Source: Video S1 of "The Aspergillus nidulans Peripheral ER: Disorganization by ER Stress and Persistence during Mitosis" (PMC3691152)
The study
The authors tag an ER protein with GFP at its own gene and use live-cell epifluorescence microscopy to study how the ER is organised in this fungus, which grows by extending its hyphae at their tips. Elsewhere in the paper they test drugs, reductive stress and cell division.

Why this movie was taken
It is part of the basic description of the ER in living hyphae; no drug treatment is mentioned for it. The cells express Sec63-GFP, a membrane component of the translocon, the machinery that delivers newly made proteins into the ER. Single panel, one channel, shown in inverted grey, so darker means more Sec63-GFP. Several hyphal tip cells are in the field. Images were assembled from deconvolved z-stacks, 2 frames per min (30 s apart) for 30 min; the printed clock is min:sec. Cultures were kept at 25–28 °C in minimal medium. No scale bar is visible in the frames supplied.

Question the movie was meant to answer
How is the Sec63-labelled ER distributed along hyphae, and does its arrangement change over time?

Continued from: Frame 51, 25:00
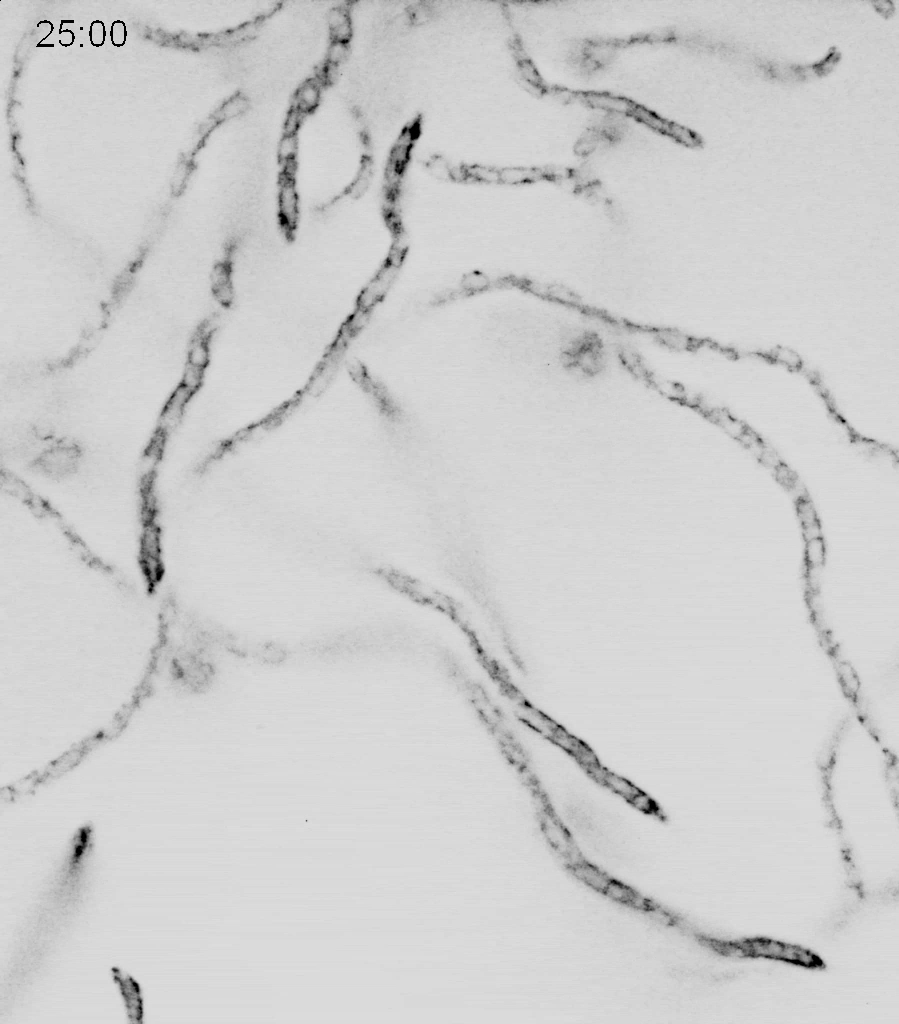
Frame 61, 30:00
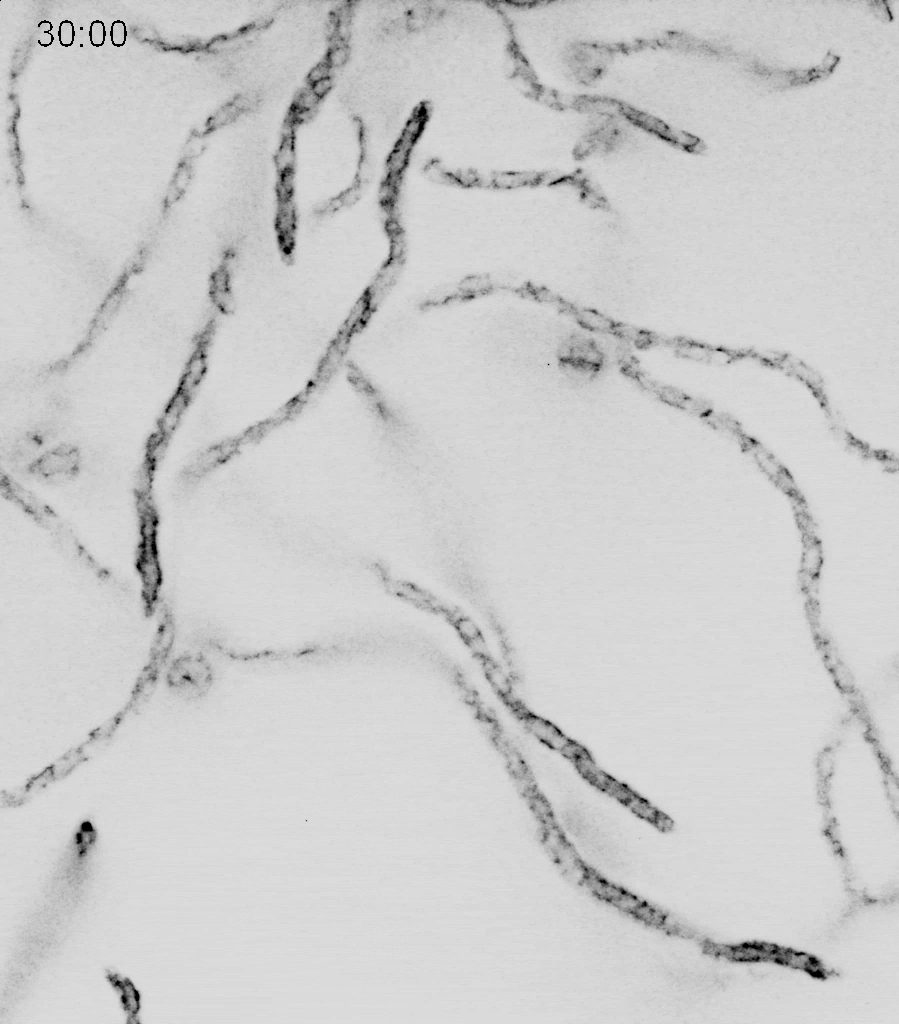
The hyphae end the movie still polarised, with dense Sec63-rich ER behind tips that keep growing slowly. The curved hypha and its neighbour gain just under one hyphal width in five minutes, in opposite directions, so field drift cannot explain both. The lower central hyphae gain half a width or less, part of which may be drift.

In the curved hypha, ER now fills the apex almost evenly. The neck at its bend no longer marks a clean edge: membrane outlines a pale space there, and dense patches lie just behind it. This weakens my suggestion that cell shape restricts ER at the neck. In the lowest hypha, by contrast, the abrupt step and sparser gap persist, with the rear edge almost fixed.

Several rings in older segments have blurred into strands although spore outlines have sharpened, so a general loss of focus is unlikely; nuclear movement or a different focal plane could explain it. Across 30 min, the tip-rich distribution lasts while its strands and boundaries do not, probably through continual ER delivery, expansion and remodelling.

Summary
These hyphae concentrate Sec63-labelled ER behind their growing tips and keep it there by continual renewal, probably matching protein import to the apex's demand for secreted cargo. At 00:00, dense strands fill long apical stretches, while older segments carry thin cortical ER and rings that are probably nuclear envelopes. By 01:30 the strands have rearranged but the polarity has not.

By 10:00 several tips have clearly advanced, and ER occupies the new apices. Over 30 min the four tips followed most closely extend by roughly six to eight hyphal widths after allowing for field drift, and growth after 18:30 runs at about half the pace before 10:00. The curved hypha bends from about 4:00, nearly halts from 8:30 to 12:00, then swings back toward its original direction between about 14:00 and 18:30.

Behind the tips, the ER changes between patches, fine networks and rows of clear spaces (18:30). In the curved hypha the dense stretch first travels with the tip at nearly constant length, then from about 20:00 ends at the stationary bend. At 30:00 dense apical ER persists, with an abrupt rear edge in the lowest hypha.

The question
Sec63-labelled ER is distributed as a gradient, densest in the apical stretch and sparser toward older segments. The overall polarity is stable, while the strands and the boundary of the dense zone change. The movie answers the question clearly for general distribution: 00:00, 10:00 and 30:00 show the same tip bias despite growth. It answers the question about change only partly. Comparing 00:00 with 01:30 shows remodelling, and 10:00 to 30:00 shows changing boundaries, but 30 s sampling cannot follow individual tubules. Focus or contrast shifts affect some rings and faint segments, and soften the whole field around 3:30. Sec63 alone cannot show whether all ER proteins share this gradient.

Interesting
First, the curved hypha turns, pauses and turns back. Its tip gains almost nothing along its own axis from 8:30 to 12:00 while other tips keep going, and apical ER stays dense throughout. In Neurospora, growth direction generally follows the Spitzenkörper (PMC6613077), so the vesicle cluster may have been repositioned. Confidence is high for the turns and for the pause, low for the cause. Imaging a vesicle marker alongside Sec63 would test it.

Second, the lowest hypha develops a sparse gap behind its dense apex between about 20:00 and 23:00, at a fixed place along the cell, still present at 30:00. A large organelle could exclude ER there, or the hypha could dip partly out of focus; a septum is possible but nothing shows one. Confidence is moderate that ER is sparser there and low on its cause; nuclear, vacuole and wall markers would help.

Third, tips slow or pause without visibly losing apical ER, so ER density may not set elongation rate. Confidence is high on slowing and low on that interpretation. Varying light dose while measuring growth and Sec63 intensity would separate phototoxicity from natural variation.

